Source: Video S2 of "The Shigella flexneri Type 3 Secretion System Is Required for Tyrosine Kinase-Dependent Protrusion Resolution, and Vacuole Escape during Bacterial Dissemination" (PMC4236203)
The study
The authors infect monolayers of the human intestinal cell line HT-29 with the bacterium Shigella flexneri (serotype 2a, strain 2457T), track individual bacteria by live confocal imaging, and test what the bacterial Type 3 Secretion System does during spread from cell to cell. They compare the wild type with a conditional mutant of mxiG, a needle component of that system.

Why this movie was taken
It is one of the wild-type examples, with no mutation or drug treatment. Yellow is a plasma membrane-targeted YFP expressed by the HT-29 cells; blue/cyan is CFP made by the bacteria after IPTG induction. Single merged panel, spinning disc confocal; Z-stacks were merged, with the planes at the basal plasma membrane left out for clarity. Imaging in these experiments began about 2.5 h after infection, at low bacterial number. Six frames, 5 min apart, about 25 min in total. Scale bar 5 µm. The paper follows one bacterium, but no arrow marks it in the end frames supplied. The very bright yellow patches are not identified.

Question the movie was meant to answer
How does an individual wild-type bacterium move relative to the host cell membranes over time, and in which cell is it at the end?

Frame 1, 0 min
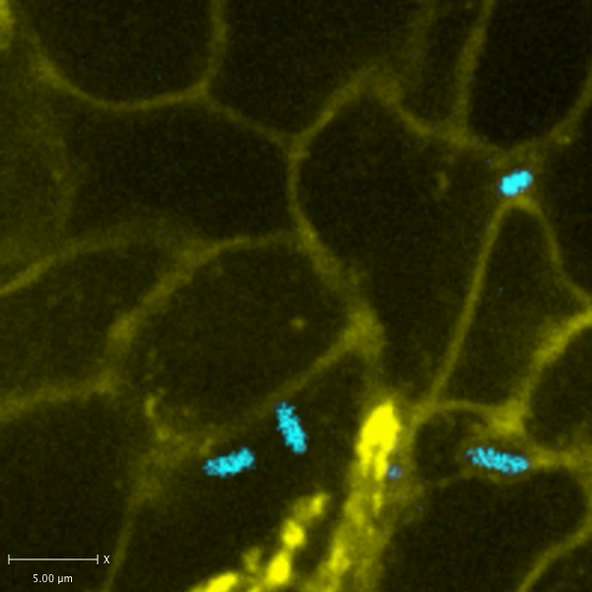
HT-29 intestinal cells form a closely packed sheet, and membrane-targeted YFP outlines the borders that Shigella must cross to spread. The CFP-filled rods are bacteria that entered earlier. From other work, Shigella uses its Type 3 Secretion System to enter cells and break out of the entry vacuole. IcsA on the bacterial surface then recruits N-WASP and Arp2/3, and the resulting actin tail drives the bacterium through the cytosol. At a cell border it can push out a membrane protrusion that the neighbour engulfs, leaving it in a vacuole with two membranes, one from each cell, which it must rupture to reach the new cytosol. The movie tests how a bacterium with a working secretion system passes through these steps; actin and secretion are not labelled.

At this low bacterial load, four clear rods are visible. Two lie in the dark interior of one cell without a distinct membrane outline, so they are probably cytosolic. A third sits where several cells meet. The fourth lies against a border of a small cell profile, with faint YFP along its sides. That could be an early protrusion, a vacuole or just the adjacent membrane; the merged planes and a single time point cannot distinguish these, or show which rods are moving.

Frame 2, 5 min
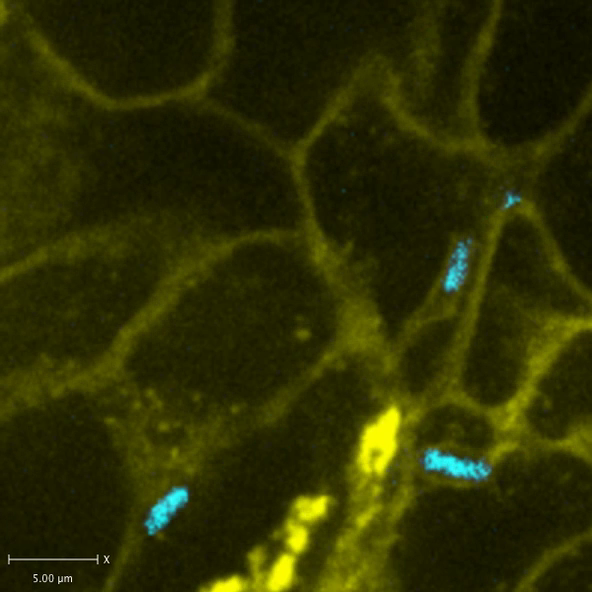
A bacterium is now probably being pushed into a neighbouring cell inside a membrane protrusion. A rod absent from this site at 0 min lies in the large cell above the bright patches, with YFP-labelled membrane along its flanks and running back toward the cell junction below. That fits an actin-driven bacterium stretching the donor membrane into the recipient, although a displaced cell border or a vacuole that has already formed could look similar.

Its origin is uncertain. One of the two probably cytosolic rods is gone, and reaching here would need about 13 µm in 5 min, plausible for actin-based motility. The rod at the multicellular junction is a nearer candidate, but a small CFP spot remains there, perhaps the same bacterium tilted or partly outside the merged planes.

The other rod in the original cell now lies against its lateral border. The bacterium by the small cell profile shifted about 2.5 µm along its membrane, still bordered by YFP, so its compartment remains unresolved.

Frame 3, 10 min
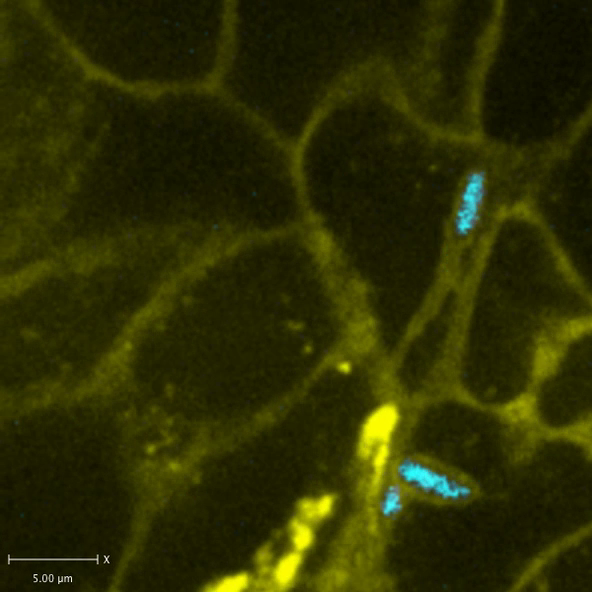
The bacterium near the bright patches is now clearly inside a membrane compartment. YFP surrounds most of the rod as a spindle tapering to a closed end in the cell interior, while its other end abuts the lateral border. This fits a late protrusion or a newly formed vacuole, and a connection to the donor cell cannot be excluded. The border that seemed to divide the small profile from the cell below is no longer distinct, so I should correct my earlier reading: the profile may be a lobe of that same cell. The intact outline gives no sign of escape yet.

The upper rod has advanced about 3.5 µm, trailing longer YFP-labelled membrane toward the junction. That strengthens the case for an elongating protrusion, presumably actin-driven.

The rod at the far lateral border and the spot at the multicellular junction are gone from view. A small CFP body now lies beside the enclosed bacterium, but its origin cannot be traced across this interval.

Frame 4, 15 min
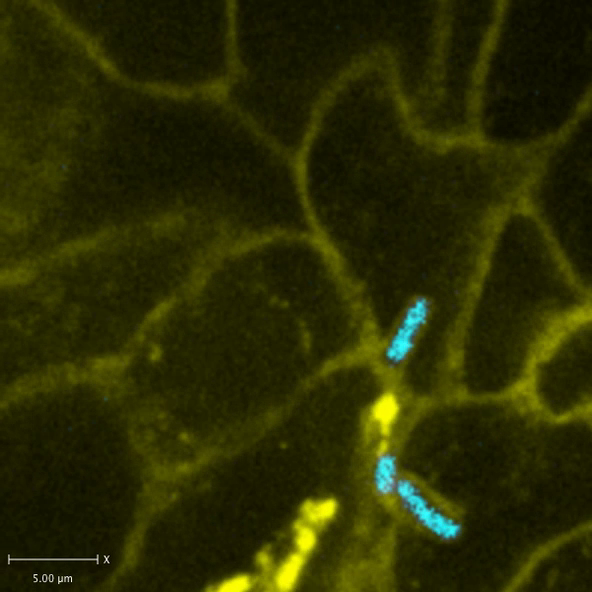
Two membrane compartments are remodelling. The bacterium in the upper cell has reversed: it now lies about 8 µm back toward the junction, and the long paired YFP membranes behind it are gone, but a thin YFP sheath still lines both sides and its outer tip. If it is the same rod, the protrusion has probably lost its forward actin push, and membrane tension has pulled it in. It could return to the donor cell or be pinched off into a vacuole near the border. The movie does not yet show which, and the retraction itself does not prove successful transfer.

The lower bacterium is still wrapped in membrane, and its compartment has swung rather than opened. The rod has pivoted so that its inner end points deeper into the cell, about 1.5 µm from its previous position, while its other end stays at the lateral border. YFP is strong along one flank, weaker along the other, and thin but still above the cytosol around the inner tip, so the outline gives no good evidence of rupture. A protrusion or a vacuole still held at the border both fit; the thinner tip may be membrane stretched over the pole or partly outside the retained planes. Its neighbour now shows a larger profile within the lateral border, without a resolvable compartment.

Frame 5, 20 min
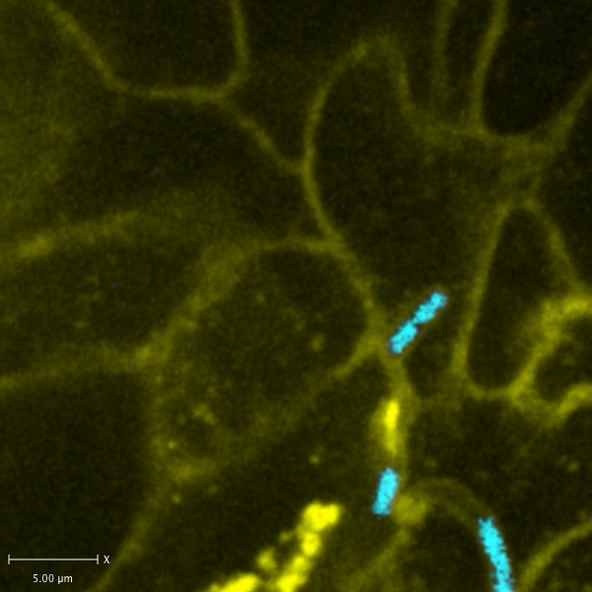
The lower bacterium is driving a long protrusion into the recipient cell, about 5 µm deeper and now partly out of view. Two parallel YFP membranes, about 1.2 µm apart, curve from a rounded YFP swelling at the lateral border to the rear of the rod and continue as a thin sheath along both its flanks. That is the form of a tubular neck drawn out behind a bacterium, and it fits renewed actin-based propulsion inside membrane, although actin is not labelled. The sheath argues against release into the cytosol. The neck has not visibly pinched off, but a fine break at the swelling or above and below the merged planes would be missed.

The upper bacterium has stalled near the junction, with YFP still along both sides and over its outer tip. It therefore remains enclosed, either in a shortened protrusion or in a vacuole-like compartment at the border. From other work, such compartments can stay joined to the donor by a thin tether (PMC4786538). A gap in CFP at mid-length suggests septation, so it is probably dividing there.

The short rod has barely moved but now appears on the opposite side of the border from the lower bacterium, probably in the neighbouring cell's cytosol.

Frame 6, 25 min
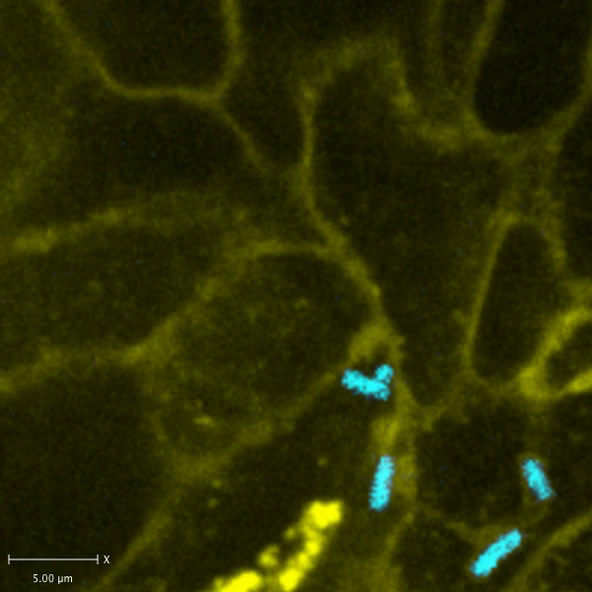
The upper bacterium has probably slipped back across the border, ending in the cell that holds the bright patches. Its site in the large upper cell is empty, and a V-shaped CFP body now lies about 4 µm away beneath the junction. The bent shape fits the septating rod splitting into two daughters still touching at one end. If so, the protrusion collapsed into its probable donor instead of sealing into a vacuole. A thickened YFP arch caps the pair on the junction side, perhaps the collapsed membrane, but no YFP lines the side facing the cell interior, fitting return to cytosol. A different bacterium arriving there cannot be excluded.

The lower bacterium has probably divided without getting free. Two rods, about 2.5 and 3.5 µm long, now occupy that region, and a thin YFP outline surrounds each. Membrane joins their compartments and runs back as a line to the lateral border, which fits two daughters in the arms of a branched protrusion. Similar branching around dividing bacteria appears in this study's secretion-mutant example (Video S5). One of the rods could instead be a new arrival, and fully pinched-off vacuoles cannot be ruled out, but neither rod looks free in the recipient cytosol.

The short rod has barely moved, suggesting little active propulsion.

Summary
Shigella spreads by actin-driven pushing: a cytosolic bacterium deforms the donor membrane into a neighbour, and must then be pinched off into a double-membrane vacuole and escape it. Otherwise it can fall back. At 0 min, two rods lay in the cell holding the bright YFP patches, probably in its cytosol. By 5 min a rod was in the large upper cell, trailing YFP-labelled membrane toward the junction, and it advanced further by 10 min. This fits an elongating protrusion. By 15 min the rod was back near the junction, still sheathed, and the long membranes had gone, suggesting retraction. It stalled there at 20 min with a mid-length CFP gap, then a V-shaped bacterial pair appeared in the bright-patch cell at 25 min, without YFP on the side facing the cell interior.

A second bacterium, below the junction, moved about 4 µm toward the lateral border between 0 and 10 min, in a YFP outline that was clear by 10 min. It pivoted at 15 min and lay deeper in the recipient at 20 min, with a double-walled YFP neck running back to the border. At 25 min two YFP-outlined rods, probably its daughters, occupied what looks like a branched protrusion.

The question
Partly answered. If the rods seen at successive times are the same bacterium, the upper one entered the neighbour within a membrane protrusion (5 and 10 min), drew back (15 min), paused at the junction (20 min) and ended in the bright-patch cell (25 min), its probable donor. That is a failed spread attempt by a wild-type bacterium: the movie shows neither a sealed vacuole nor release into the neighbour's cytosol. The 15 to 25 min frames best support the return. Five-minute gaps, merged planes and an uncertain origin before 5 min limit the tracking. The lower bacterium pushed into its recipient but stayed in membrane, so it shows no completed spread either; whether its compartment was later cut off from the donor is unresolved.

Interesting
1. The upper bacterium apparently reversed despite being wild type. In later HT-29 tracking, 69% of wild-type bacteria spread successfully, and failed protrusions kept PtdIns(4,5)P2 in their membrane, where cortical actin is thought to hinder scission (PMC8853559). The same may have happened here, or propulsion may have been lost before scission so that cortical tension pulled the protrusion in. Moderate confidence in the reversal, low in the cause. Faster imaging with a PtdIns(4,5)P2 probe, labelled F-actin and differently coloured donor and recipient membranes would test this.

2. The same bacterium probably kept growing during the failed attempt: it appeared about 3 µm long at 5 min and 4 µm at 20 min, then showed a septum-like gap and a V-shaped pair. The lower bacterium probably also divided, yet its protrusion was still long, so division need not collapse one. Division might disturb polar IcsA and propulsion, or simply coincide with stalling. Division is likely, but a causal link is speculative. Labelled FtsZ and IcsA, followed over many protrusions, would separate these.

3. The bright YFP patch beside the junction shrank and faded between 0 and 25 min, while the patch deeper in the cell persisted. This may be membrane redistribution near the infected border, or drift out of the retained planes. Low confidence. Full Z-stacks with endosomal and apical markers, compared with uninfected cells, would tell.

